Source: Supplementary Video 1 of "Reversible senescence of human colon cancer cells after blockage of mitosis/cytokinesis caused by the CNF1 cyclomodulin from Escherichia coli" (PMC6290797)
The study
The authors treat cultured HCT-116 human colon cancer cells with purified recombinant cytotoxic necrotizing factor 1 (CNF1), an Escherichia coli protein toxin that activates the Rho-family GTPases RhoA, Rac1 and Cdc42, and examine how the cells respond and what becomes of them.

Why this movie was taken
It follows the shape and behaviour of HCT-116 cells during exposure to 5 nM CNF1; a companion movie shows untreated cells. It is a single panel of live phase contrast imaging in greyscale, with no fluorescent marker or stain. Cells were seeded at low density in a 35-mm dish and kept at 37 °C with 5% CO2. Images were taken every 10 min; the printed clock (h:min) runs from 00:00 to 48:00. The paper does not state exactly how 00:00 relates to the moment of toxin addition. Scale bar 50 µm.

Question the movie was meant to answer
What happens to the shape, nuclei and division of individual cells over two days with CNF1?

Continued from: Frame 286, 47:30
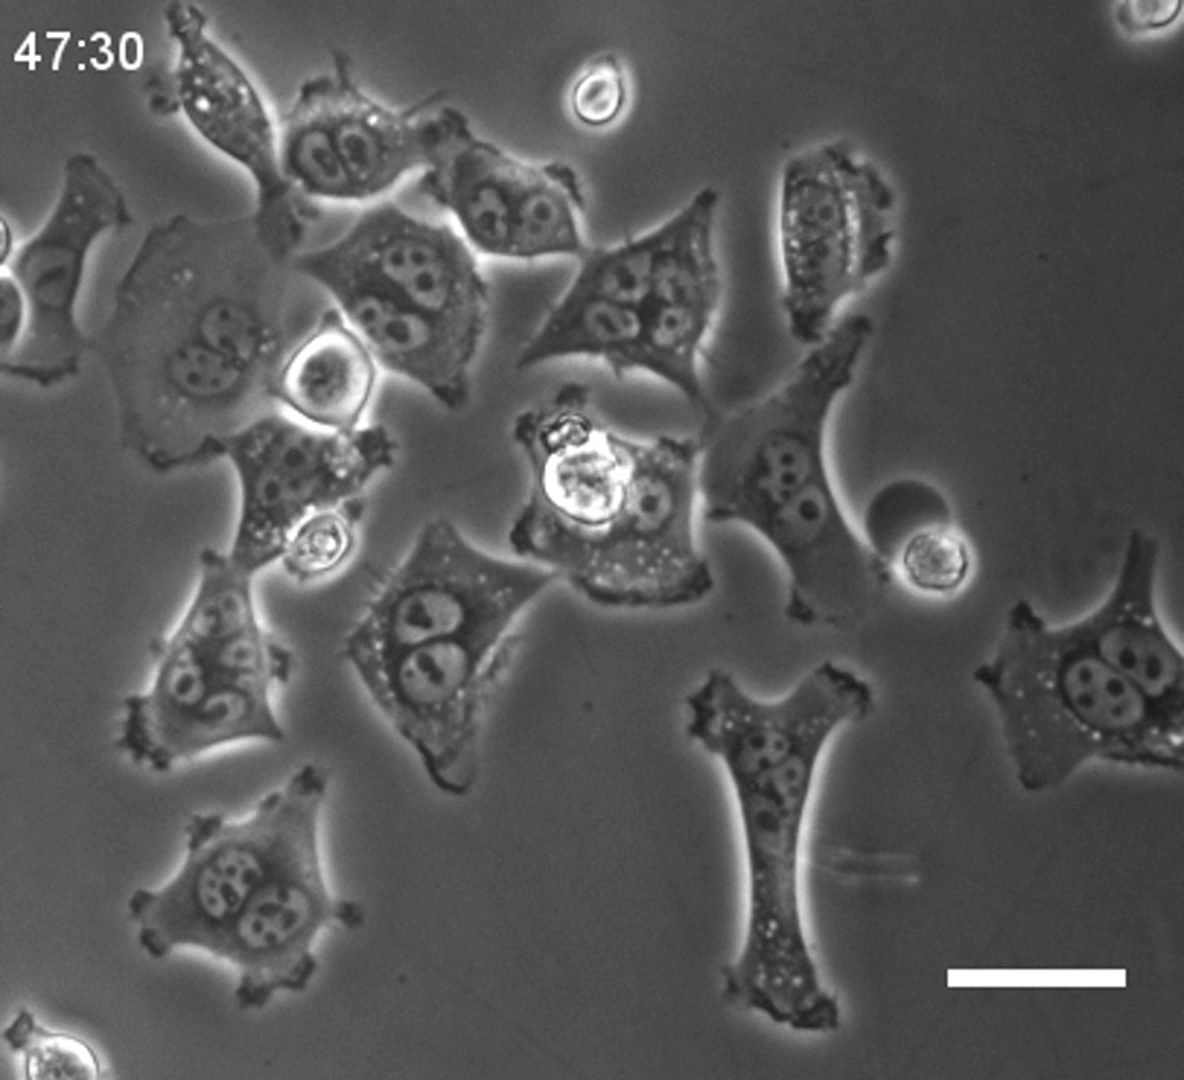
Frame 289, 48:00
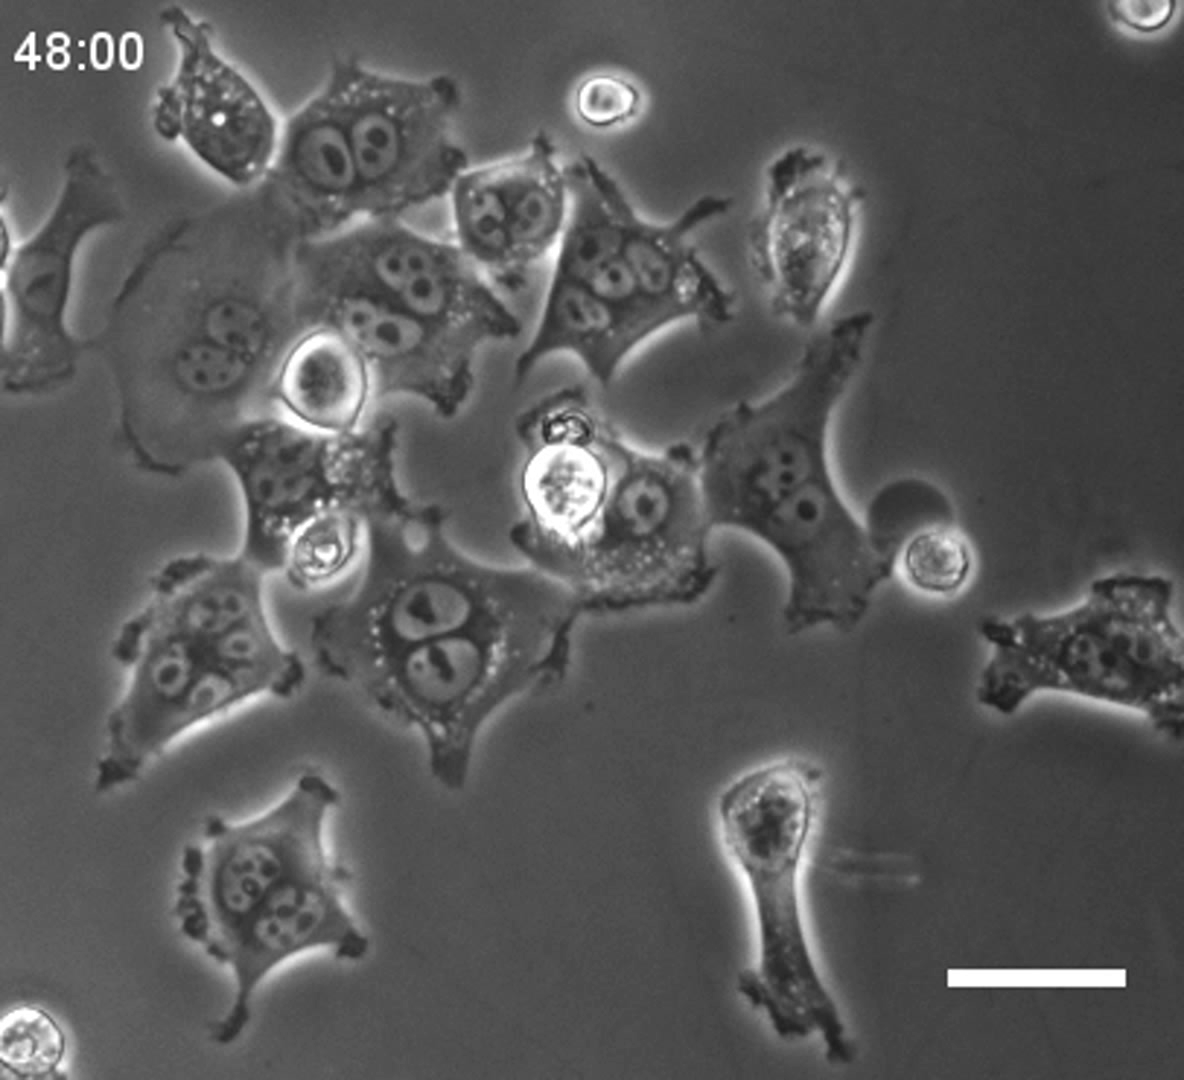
The movie ends with the multinucleate cells alive, undivided and still switching between contraction and spreading. The binucleate cell at the right edge balls up at 47:40 and reopens with ragged ruffles by 47:50, too fast for mitosis. The long lower-right cell keeps its two upper arms until 47:50, then draws them into a bright rounded body above its remaining foot by 48:00; contraction is likelier, but mitotic entry remains open.

The four-nucleus cell releases the tail touching its neighbour and sends new arms the other way, its nuclei staying together. The binucleate cell below the island instead broadens within 20 minutes. Such opposing behaviours fit RhoA contractility and Rac1/Cdc42 protrusion persisting together, though their activities are not measured here.

The island sphere is still round, while the granular and ballooned cells do not recover. Overall, repeated nuclear division with failed cytokinesis best explains the multinucleate population. The untreated companion movie supports CNF1 as the cause: rounded cells there furrow within about 20-40 minutes and leave two small, smooth-edged cells.

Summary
HCT-116 cells use Rac1 and Cdc42 to protrude, and RhoA to contract, round up and cleave. Cytokinesis needs these GTPases switched on and off locally, which CNF1's deamidation prevents. At 00:00 the cells are small, many still round and spreading. During the first hours they ruffle and separate, and two probably divide (02:00 and 06:30). From 03:00 onward other cells leave a long rounded state undivided; the first of these shows two clear nuclei by 20:50, and another by 16:50. Cleavage also fails after it has begun: two separate spheres form at 12:30 but one is taken back by 14:00, a binucleate cell's furrow ingresses and regresses at 26:10-26:30, and an unequal pair rejoins by 42:20. Clusters of three or more nuclei are present by 28:20, and one probable binucleate cell rounds and returns with about four nuclei by 42:10. Throughout, cells contract and respread, often within 10-20 minutes, so actomyosin and edge protrusion still work. By 48:00 most survivors are large and multinucleate: the cell area in the field rises from about 12% to 41%, and the lowest cell covers about three times the area of a cell there at the start. A few neighbours are granular or ballooned and probably dying. GTPase activities were not measured.

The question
Individual cells become ruffled, spread and larger, keep entering apparent mitosis, and often fail cytokinesis, ending with two or more nuclei. The movie answers the question of shape and outcome clearly: compare 00:00 with 28:20, 37:40 and 48:00. The lost daughter (12:20-14:00), furrow regression (26:10-27:00) and the step from two nuclei to about four (36:20-42:10) show the likely route. The answer about division is partial, because chromosomes are unlabelled, crowding hides lineages, and some roundings are only contraction. Failure is not universal: two cells at the island's edge apparently separated at 28:10. In the untreated movie (24 h), the rounded cells that can be followed furrow within about 20-40 minutes and leave two small cells, and the edges stay smooth and the islands cohesive. This supports CNF1 as the cause, although each condition is one field.

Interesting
Binucleate cells seem to cycle again (the furrowing cell, 25:20-27:00; the wedged sphere, 36:20-42:10), and they can return with two, three or about four nuclei. Pooled centrosomes, giving bipolar or multipolar spindles, could explain the range. HCT-116 has wild-type p53, and p53 can hold its tetraploid cells in G1 (PMC4224386), so these cells bypass or delay that arrest. I am moderately sure of the re-entry and unsure of the cause. H2B, centrosome and FUCCI reporters with p21 staining would test it.

One rounded cell persists for about three hours, and the island sphere for eleven. Extra centrosomes could delay spindle assembly, but the island sphere may be stalled or dying. I am confident of the duration, not of mitosis. Labelled chromosomes, phospho-histone H3 and a caspase reporter would separate these.

Cells alternate between contraction and spreading within 10-20 minutes, although their GTPases should be locked on. Activated Rac1 and RhoA are also degraded by the proteasome after CNF1, so activation can be transient (PMC8709095); feedback below RhoA or incomplete modification could add to this. I am sure of the shape cycles, not of their cause. RhoA and Rac1 FRET sensors, proteasome and ROCK inhibition, and catalytically inactive CNF1 would test it.

